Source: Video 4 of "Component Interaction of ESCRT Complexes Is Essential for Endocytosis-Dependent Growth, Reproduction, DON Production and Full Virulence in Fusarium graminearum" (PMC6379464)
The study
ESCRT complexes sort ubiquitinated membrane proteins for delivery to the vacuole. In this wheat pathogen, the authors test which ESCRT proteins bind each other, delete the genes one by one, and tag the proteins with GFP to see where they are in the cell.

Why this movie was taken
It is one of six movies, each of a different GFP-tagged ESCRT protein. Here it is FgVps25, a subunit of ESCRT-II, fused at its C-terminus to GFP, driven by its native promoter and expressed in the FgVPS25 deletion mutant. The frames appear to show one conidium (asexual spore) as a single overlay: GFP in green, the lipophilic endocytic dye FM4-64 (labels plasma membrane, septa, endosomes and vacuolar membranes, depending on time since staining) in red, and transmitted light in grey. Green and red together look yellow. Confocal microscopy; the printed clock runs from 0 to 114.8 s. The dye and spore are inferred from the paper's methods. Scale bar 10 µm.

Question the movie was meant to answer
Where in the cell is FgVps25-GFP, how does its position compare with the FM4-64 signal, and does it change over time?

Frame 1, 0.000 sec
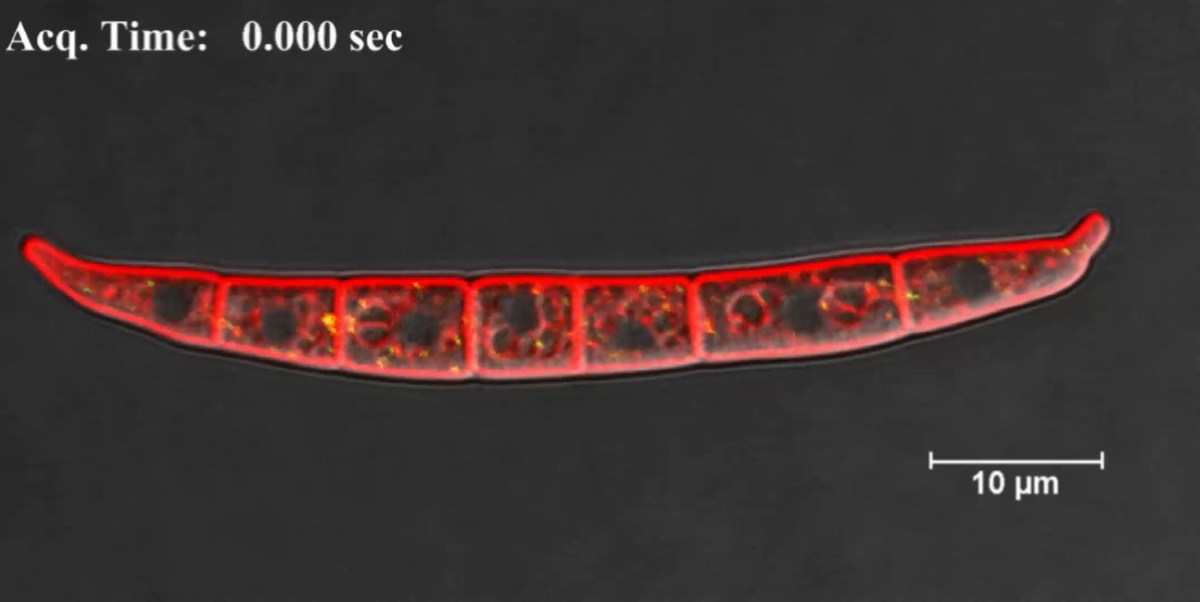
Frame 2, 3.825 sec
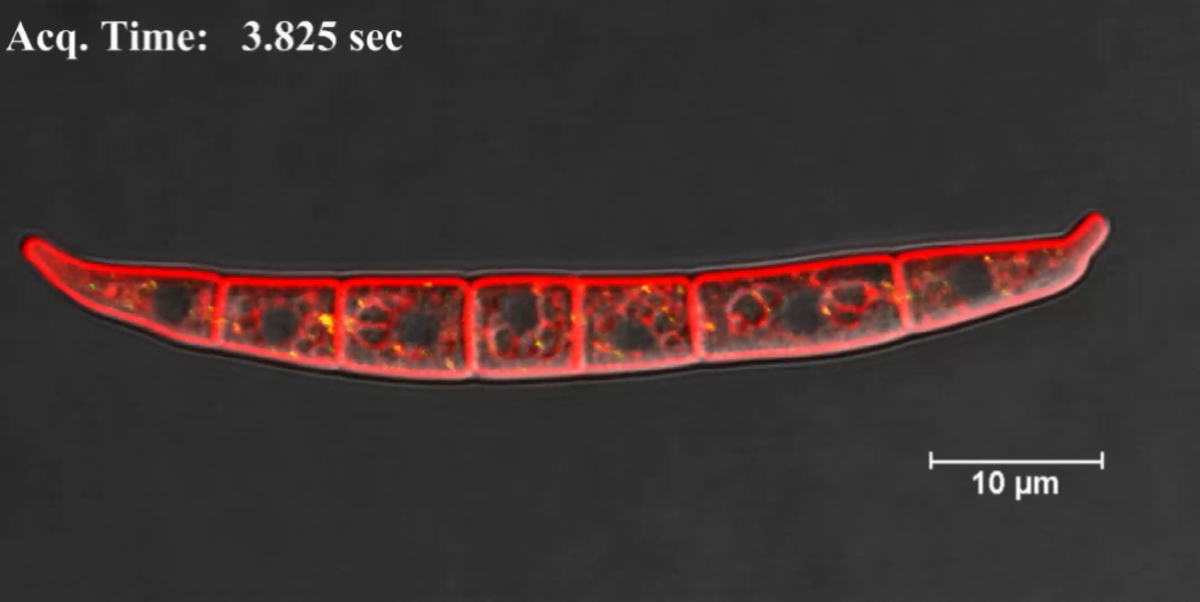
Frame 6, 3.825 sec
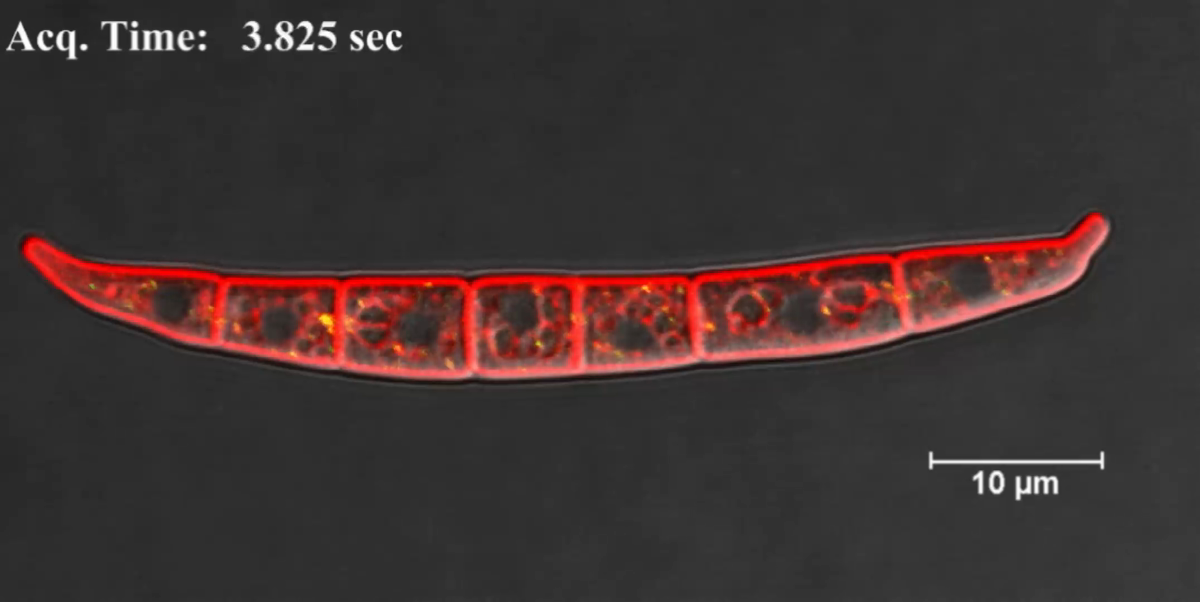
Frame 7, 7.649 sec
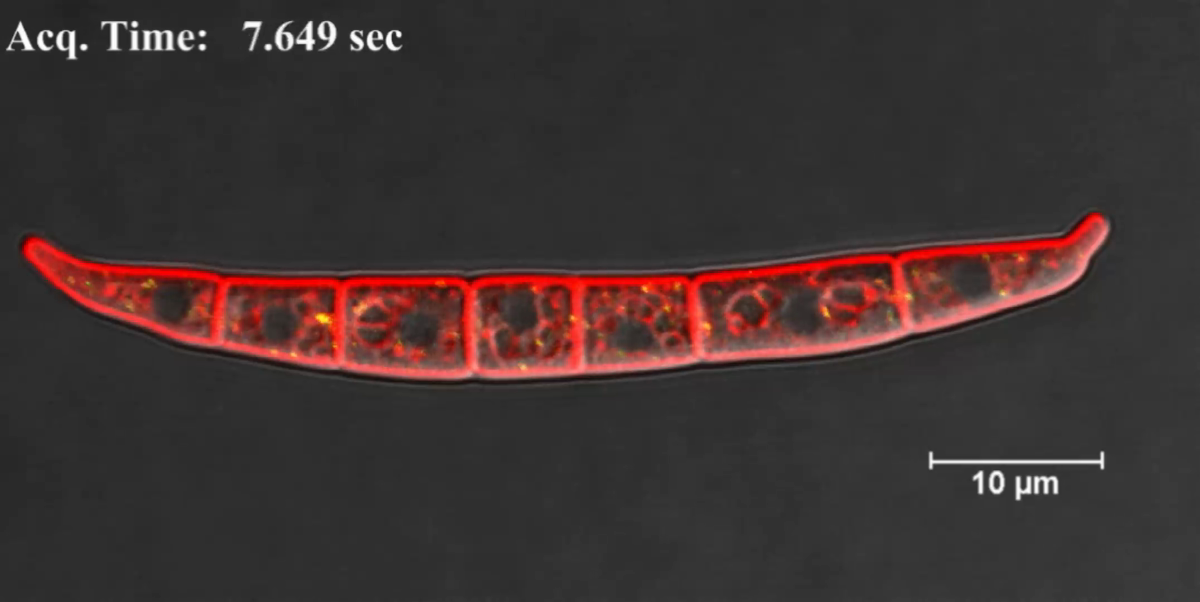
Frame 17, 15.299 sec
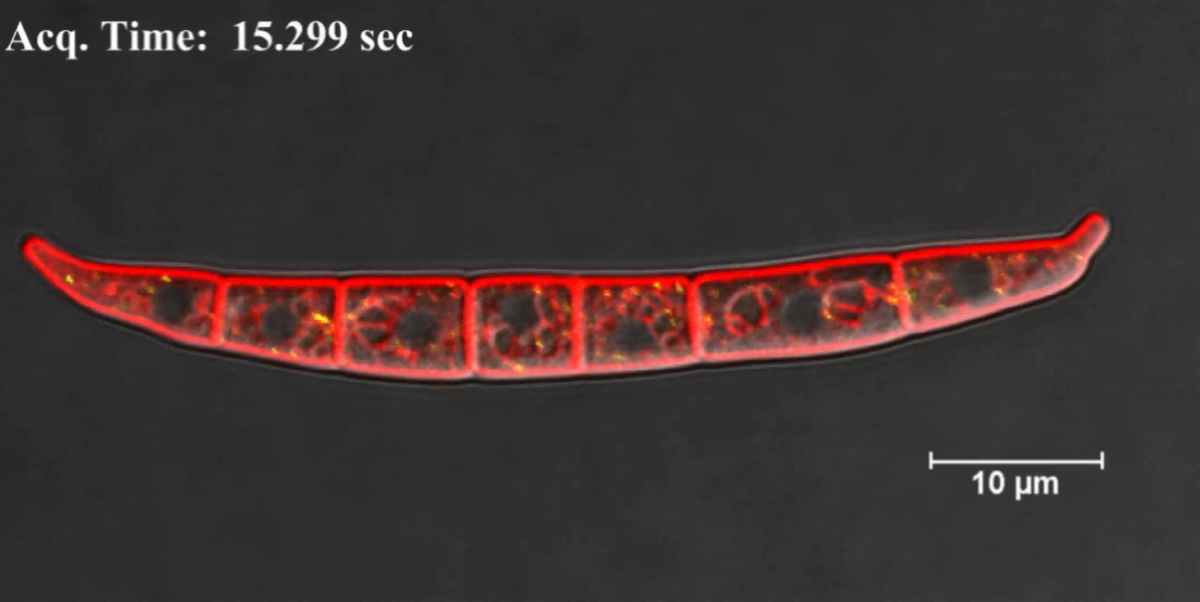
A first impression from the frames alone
Lasting or recurrent FgVps25 groups sit near the centres of septa, where pores are expected. Frames: a dye-positive FgVps25 cluster beside the second septum is present in every image, a group just inside the fifth septum lasts with changes of shape, and puncta recur at the sixth. All lie near the middle of the wall rather than spread along it. Established: septa of related fungi have central pores. Inference: late endosomes may be tethered at a pore-linked site, so that ESCRT-II sorting is staged there. The background does not predict this.

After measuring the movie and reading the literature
Cell-sorting spots gather at centres of spore walls
In six spores of a wheat-infecting fungus, each with a different ESCRT (membrane-sorting) protein tagged, the tagged spots were denser beside the middle than beside the edges of all 31 internal cross-walls; what puts them there was not tested.

What could not be tested comes first: these movies have no pore, Woronin-body or microtubule marker, no non-ESCRT GFP control, and one spore per protein. The location below is measured; its cause is not.

ESCRT proteins sort membrane cargo on endosomes on its way to the vacuole. The first reader saw lasting groups of FgVps25-GFP near the middle of three cross-walls of one Fusarium conidium. That is right. The movie holds 31 distinct images, 3.8 s apart. After straightening the spore, the group left of septum 2 and the one right of septum 5 were present in all 31 images, and septum 6 had a spot in 97%. The other three septa show it more weakly.

The other five movies, each a different protein and spore, repeat it. GFP beside the septal centre exceeds GFP beside its edge at 31 of 31 septa, and on 57 of 62 faces. The mean picture is two lobes facing each other across the wall. Shifting the septa along each spore rarely matches this (p 0.001 to 0.03). Septal centres hold 26-42% of the brightest GFP pixels in 7-12% of the area.

Red bleed-through is excluded: the equally red septal edges are dark in GFP. Packing is not. FM4-64 also rises at septal centres on 56 of 62 faces, by 1.25-fold against 1.83-fold for GFP. At equal dye brightness GFP stays enriched, but over side-wall cytoplasm by only 1.2-1.4-fold in four of six movies. Against packing as the sole cause, corners, where a round nucleus leaves most room, are low. Also against a special septal anchor: in two movies 9-10% of windows away from septa hold equally lasting groups.

In Aspergillus nidulans, microtubule minus ends lie at septa and activated dynein gathers there, so dynein-borne endosomes might be drawn to such a site; I give this 0.4. Neurospora has no recognised septal organising centre. Sorting 'staged' at the site is untested, and the pattern is not special to ESCRT-II.

The paper calls the spots mobile and vacuole-adjacent; Figure 7 shows septal groups unremarked. Two hyphal panels with a visible septum show no obvious clustering. FgBem1 is known at F. graminearum septal centres. Ten searches found no ESCRT spots there; paywalled work was not searched.

Decisive tests: many conidia in 3D with a pore marker, tubulin, FgRab7 and a non-endosomal GFP control, and microtubule depolymerisation.

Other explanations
(1) Packing: nuclei and vacuoles push endosomes into leftover cytoplasm near septa. FOR: GFP is depleted at mid-width 2-3 µm from septa; FM4-64 is raised at septal centres on 56 of 62 faces; the dye-matched excess over side-wall cytoplasm is only 1.2-1.4 in four movies. AGAINST: a round body against a flat wall leaves most room at corners, yet corners are low (0.7) and the centre high (2.5). Sole cause 0.2; contributor likely. (2) Tethering to pore or Woronin-body proteins. FOR: groups lasting 31 of 31 images; paired lobes. AGAINST: no marker; groups change and move, and equally lasting groups sit away from septa. 0.2. (3) Red bleed-through or compression colour error. AGAINST: edges of the same red septa are dark in GFP, lobes flank the reddest line, and Figure 7's GFP-only panel shows Vps36 spots lined up at a septum. 0.02. (4) Aggregates of tagged protein. AGAINST: native promoters, six proteins, mobile spots. FOR: function of each fusion not checked here. 0.08. (5) Property of conidia (for example old or plugged septa), not of growing hyphae. FOR: no obvious clustering at the visible septa in two hyphal stills. Compatible with the main explanation; 0.3.

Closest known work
Nearest by site and species: PMC8689521 (opened at 'septum'): F. graminearum FgBem1-GFP concentrates at the septal pore or centre in hyphae; but it is a polarity protein, and its endosomal PX proteins (Snx3, Mvp1, Vps5) are listed as endosomal, not septal. Nearest by mechanism: PMC7649786 and PMC9802684 (both opened at 'septum'): in A. nidulans, minus ends lie at septa and activated dynein gathers there; a motor, in hyphae, and early endosomes are followed at tips. What is left as new: ESCRT-positive spots gathered beside septal centres, in conidia. Others: PMC10823093 (opened at keywords): septal pore as organising centre in A. nidulans, not recognised in Neurospora. PMC10441910 (opened at keywords): F. graminearum retromer puncta in hyphae and conidia; septum only in dye methods. PMC9882315 (opened at keywords): Woronin bodies ride early endosomes but do not need this to reach septa. PMC2884189 (searched): A. nidulans Vps32/DidB, no mention of septa. PMC10023807 (opened at keywords): A. oryzae septal-pore screen, no ESCRT hit in the passages found. PMC5656841, PMC5345055 (abstracts only): Woronin bodies beside septal pores.

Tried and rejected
Treating 150 frames as 150 time points: rejected, only 31 images. Automatic septum detection gave false peaks on vacuole walls; 31 septa were chosen by eye from those peaks and the straightened images. An X-shaped haze around the septal centre in the mean map resembles radiating tracks, but nuclear and vacuolar outlines would give the same shape; not claimed. Groups on both faces of every septum: rejected; 5 of 62 faces show no centre excess and three are nearly always empty (Video 3 septum 2 right and 3 left, Video 6 septum 2 left, 0.03). Persistence as a mark of septal sites: rejected; 9-10% of windows away from septa in two movies are as persistent. Passage through the pore: not resolvable at 3.8 s per image.

